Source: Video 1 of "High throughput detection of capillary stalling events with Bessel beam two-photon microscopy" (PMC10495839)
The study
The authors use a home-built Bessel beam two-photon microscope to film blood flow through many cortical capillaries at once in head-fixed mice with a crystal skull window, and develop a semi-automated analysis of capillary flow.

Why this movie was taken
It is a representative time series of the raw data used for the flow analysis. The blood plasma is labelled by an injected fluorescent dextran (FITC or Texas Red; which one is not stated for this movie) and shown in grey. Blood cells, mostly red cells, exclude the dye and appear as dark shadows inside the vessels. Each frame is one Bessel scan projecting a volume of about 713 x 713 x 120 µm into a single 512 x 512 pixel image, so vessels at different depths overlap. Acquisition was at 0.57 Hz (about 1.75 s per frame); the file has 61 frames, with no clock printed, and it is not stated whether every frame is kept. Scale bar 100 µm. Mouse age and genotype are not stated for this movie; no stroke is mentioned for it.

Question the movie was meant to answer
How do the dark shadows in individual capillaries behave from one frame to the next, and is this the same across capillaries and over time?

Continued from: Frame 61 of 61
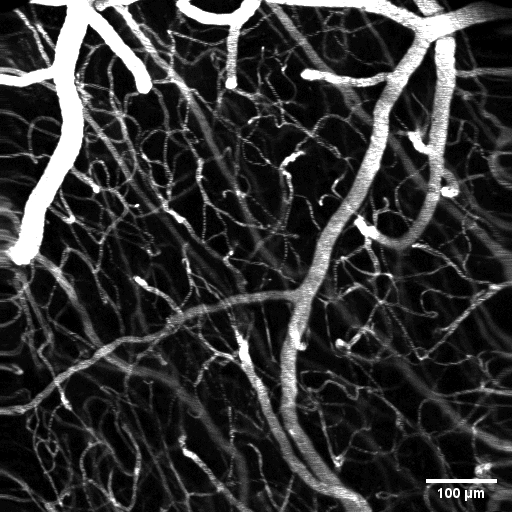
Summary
Cortical capillaries carry blood cells in near single file, separated by plasma, while oxygen and nutrients cross their walls. The dextran marks only plasma, so each cell or tight group of cells appears as a dark gap. Over about 105 s, if every frame was kept, most readable capillaries show a new arrangement of shadows at each scan, on unchanged paths; the wide vessels that could be measured keep their width to within about 4%. This fits flow fast enough to replace the cells within about 1.75 s. Some capillaries, such as the vertical one beside the oblique deep vessel, stay beaded; others alternate between plasma-rich and cell-rich filling, probably because cells divide unevenly at upstream junctions. A few behave differently for a time. A plasma pocket in a short capillary below the side branch stays fixed for frames 1 to 15 (at least 25 s) and is gone at frame 16. A thin stretch near the top of the long vessel holds an unchanged plasma line for frames 21 to 28 (about 12 to 16 s). A branch and mesh below the left part of the side branch lose almost all their cells at frame 28 and are beaded again by about frame 50.

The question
The movie answers this in large part. In most readable capillaries the shadows are rearranged between scans, as frames 5, 6 and 12 to 14 show, and neighbours can change in opposite ways (frames 30 to 31). Behaviour is not uniform in space or time: the two unchanged stretches are most likely temporary stalls, each confined to a short segment and each ending within one scan, while neighbouring capillaries kept flowing. The cell-poor branch is less certain, since plasma without cells cannot show whether it moves, and occasional cells did pass. A thin branch that stayed dim for frames 34 to 38 may hold packed, slowed cells. I see no spread of these events across the field. Sampling is too slow to follow individual cells or measure their speed or direction, and overlap and depth shifts leave faint segments, and stalls of one or two scans, uncertain.

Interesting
The stalls were brief and local. A leukocyte held at a narrow point is a common suspect, but no cell is labelled here. In other work on mouse cortex, spontaneous stalls occur in healthy animals and lower the oxygen inside the capillary (PMC12340613). I am fairly confident that the first pocket was a stall, and moderately so of the second stretch. A leukocyte label with fast line scans of these segments would test it.

Half a minute of nearly pure plasma in one branch means tissue there may have received fewer red cells while the vessel still looked open. An upstream plug or a shift in how cells divide at a junction could cause it; my confidence in either is low. Line scans of all branches of the parent junction would separate them.

The capillary dropping toward the side branch repeatedly shows a second arm around a small gap, from frame 2 onward and always at one place. I am fairly confident that this is a fixed tiny loop or coil whose side arm alternates between plasma and cells. A high-resolution depth stack would confirm it.

A wall spot and a ring-like mark in the curved vessel, and a faint mark in the deep oblique vessel, hold their positions throughout while flow textures change. They could be adherent leukocytes, perivascular cells or shadows from structures above. My confidence in any identity is low; a leukocyte label, depth sections and repeat imaging an hour later would help.

